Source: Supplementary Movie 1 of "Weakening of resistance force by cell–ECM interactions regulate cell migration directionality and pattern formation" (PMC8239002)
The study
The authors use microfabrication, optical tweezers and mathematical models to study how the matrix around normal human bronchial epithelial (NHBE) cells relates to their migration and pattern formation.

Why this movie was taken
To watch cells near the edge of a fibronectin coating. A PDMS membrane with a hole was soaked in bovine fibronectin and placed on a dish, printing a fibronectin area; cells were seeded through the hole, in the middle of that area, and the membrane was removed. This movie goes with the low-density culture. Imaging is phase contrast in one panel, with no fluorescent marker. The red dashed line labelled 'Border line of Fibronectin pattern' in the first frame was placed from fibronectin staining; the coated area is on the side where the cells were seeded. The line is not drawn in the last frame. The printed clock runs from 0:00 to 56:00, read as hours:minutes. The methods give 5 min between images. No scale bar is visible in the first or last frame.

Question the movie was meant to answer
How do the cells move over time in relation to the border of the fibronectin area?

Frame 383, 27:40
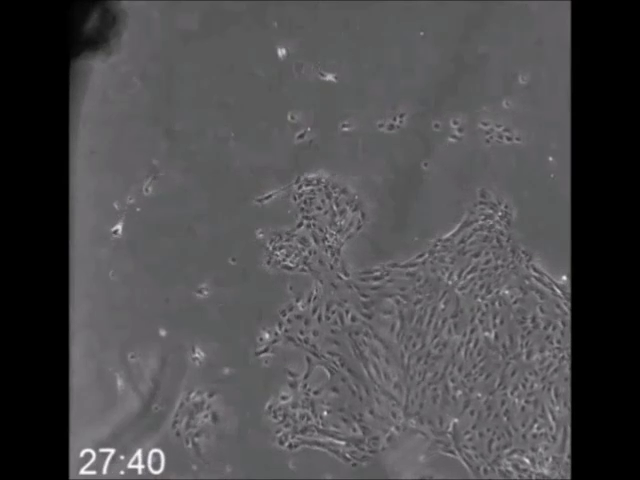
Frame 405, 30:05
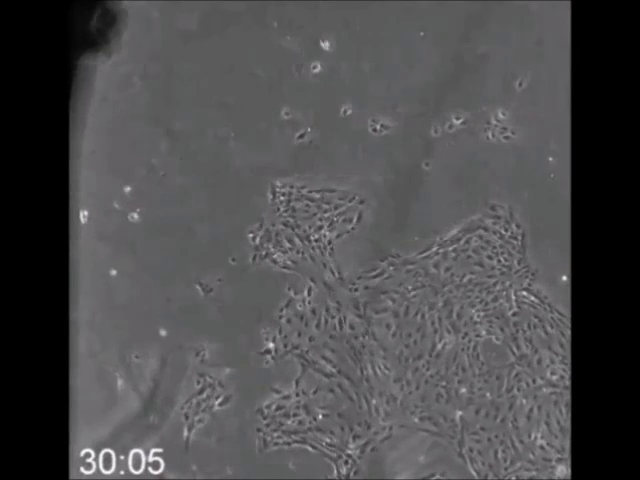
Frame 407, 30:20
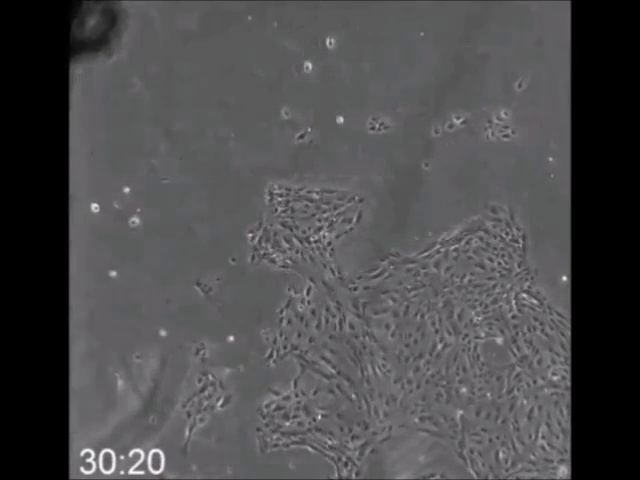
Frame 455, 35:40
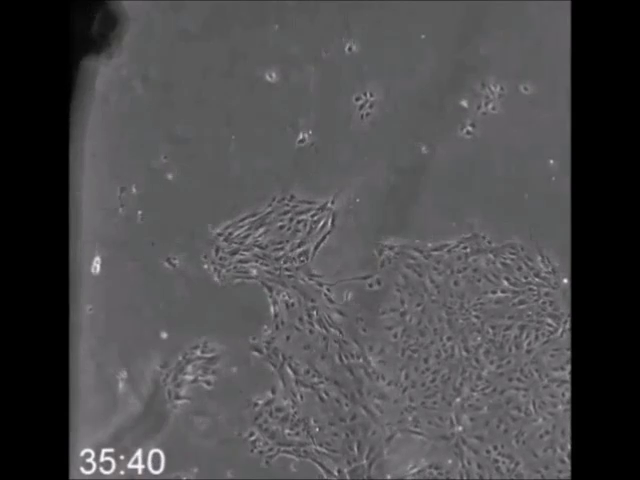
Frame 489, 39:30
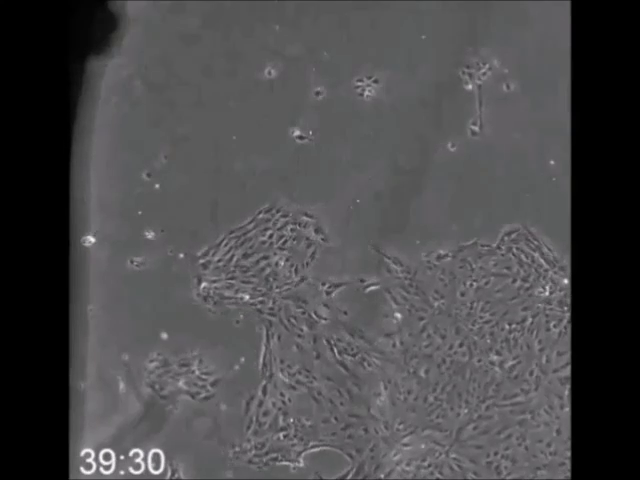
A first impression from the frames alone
A seam in the sheet stays at nearly the same place for about 30 hours while both sides are rebuilt. Seen: the neck-side recess at 25:00, the parted strand at 34:45-39:30, the bridged hole at 41:30-42:10, the V-notch at 47:30 and the narrow cleft at 56:00 all lie in almost the same part of the dish, although the cells on both sides move, fuse and reorient. The early gap between the cord and the dense centre (3:10-7:00) lies roughly below it. A faint stationary dark streak crosses the bare surface toward this site. The notes treat each opening as a separate tension failure. Inference: a local surface feature (scratch, residue, thin coating) or a matrix boundary laid down by the two original cell groups may set where the sheet splits. Against a strict barrier, the formerly tethered cluster appears to cross the upper part of the streak between 39:30 and 45:15, and cells do fill the lower part of the seam. A persistent mechanical boundary between two cell populations would give the same pattern without any surface defect.

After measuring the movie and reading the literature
A sheet's notch lingers but slides past streak
In one movie, the notch between two fused parts of an airway-cell sheet lasts about 33 hours, but it is a single notch that slides roughly 0.45 mm sideways past a fixed dark streak that cells can cross; why it stays open is untested.

What cannot be tested comes first: the cause. This is one notch in one dish, seen in phase contrast, with no image of adhesion, tension or surface at the site.

The first reader saw a split staying in almost the same part of the dish from about 23 to 56 h, and suspected the dark streak that points into it. The persistence is real. A fixed place is only partly right, and the link to the streak is not supported, though a weak influence is not excluded.

The movie is stable to 0.05 px. The streak is fixed, continues under the sheet, has soft edges, and is similarly dark on bare dish and under cells. This fits an out-of-plane optical band but does not prove one.

The openings are stages of one continuous notch. It persists as a corner once a separate cluster joins the main sheet. As the left part moves left and the right stays or moves right, its floor becomes a strand, a bridged hole and then a V. It keeps its height but slides about 77 px (roughly 450 um) left, from 19 px right of the streak to about 68 px left of it (scale).

The streak is not a strict barrier. Cells in the joined sheet flow through it in 5 of 5 epochs, one loose cluster crosses it, occupancy above is not reduced on it, and the right lobe eventually passes it beside the cleft.

Several measurements lean the other way. Bare area is concentrated near the streak. At row 260 the right edge of the gap is within 18 px of it in 12 of 12 sampled frames between about 22 and 49 h, although at rows 220 and 240 it wanders widely. Motion is poorly correlated at and just right of the streak in frames 405-541, partly recovering later. Shallow minima near the streak precede the fusion. Divergence of two joined bodies can explain the poor correlation; it does not by itself explain the row-260 match, which may be coincidence.

In the source paper the streak is visible but unremarked in Fig. 1e. The fibronectin stain has no continuous strip along it, only a round pale patch partly over its path, and does not reach the notch. The event repeats in 0 of 4 other movies viewed; in Movie 2 a colony covers part of a similar band without splitting.

Boundaries that shift after like epithelial sheets collide are known (PMC9276766). What is left here is one long-lived open corner. The best reading, at about 65%, is an ordinary fusion corner between diverging parts of a sheet. Matrix and topography imaging at the notch, and repeats without the streak, would decide.

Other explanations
1. A scratch, residue or thin coating along the streak sets the split. For: bare area peaks 0-20 px left of it; right edge at row 260 near it in 12 of 12 sampled frames; correlation dip. Against: notch slides from +19 to -68 px; flow through the streak in 5 of 5 epochs; 1 cluster crosses; the edge wanders at rows 220 and 240 and the right lobe finally passes; no matching continuous strip in FN stain, which stops above the notch. A strict barrier is excluded; a weak influence is not. About 15%.
2. Inner rim of the fibronectin coat. For: Fig. 1e FN shows an arc-shaped inner limit. Against: mapped by hand to movie y of about 155-205, some 100 px above the notch, and across rather than along the seam; assumes that the panels share a field. About 5%.
3. Lasting mechanical boundary between the first cord and dense centre. For: correlation dip in 405-541. Against: the early gap fills, motion across the line is coherent (0.56) in 293-345, and the partner in the cleft is a later-fused cluster. About 13%.
4. Drift or compression artefact: registration within 0.05 px; under 2%.

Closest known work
PMC9276766 (passages opened): colliding genetically identical MDCK monolayers fuse without mixing, and with size or density mismatch the boundary moves for 15-20 h, the wider or denser tissue displacing the other, then stops. Same: two like epithelial bodies meet and their boundary shifts. Differs: labelled, designed, replicated collisions with closed straight interfaces; here 1 open corner in unlabelled NHBE cells, density not measured. Left as new: only that such a corner can stay open for about 33 h while sliding, in one dish. PMC4309897 (abstract only): closure over non-adherent gaps by multicellular tension; a possible analogue of the bridged hole, not tested here. PMC8239002 (source, opened): same movie, only the outer border discussed.

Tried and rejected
First notch detector failed because a top-edge artefact was taken as sheet; repeated with edges masked. Pooled offset statistics in a check include left-margin mis-picks before about frame 400 and are not used. Mean shear showed no consistent peak at the streak. A chance test on several openings was not run: they are stages of one continuous notch. Not run or not possible: single-cell tracks across the seam, chance test of the edge-streak match, surface and matrix imaging. The FN rim was considered and placed about 0.6 mm away by hand mapping.

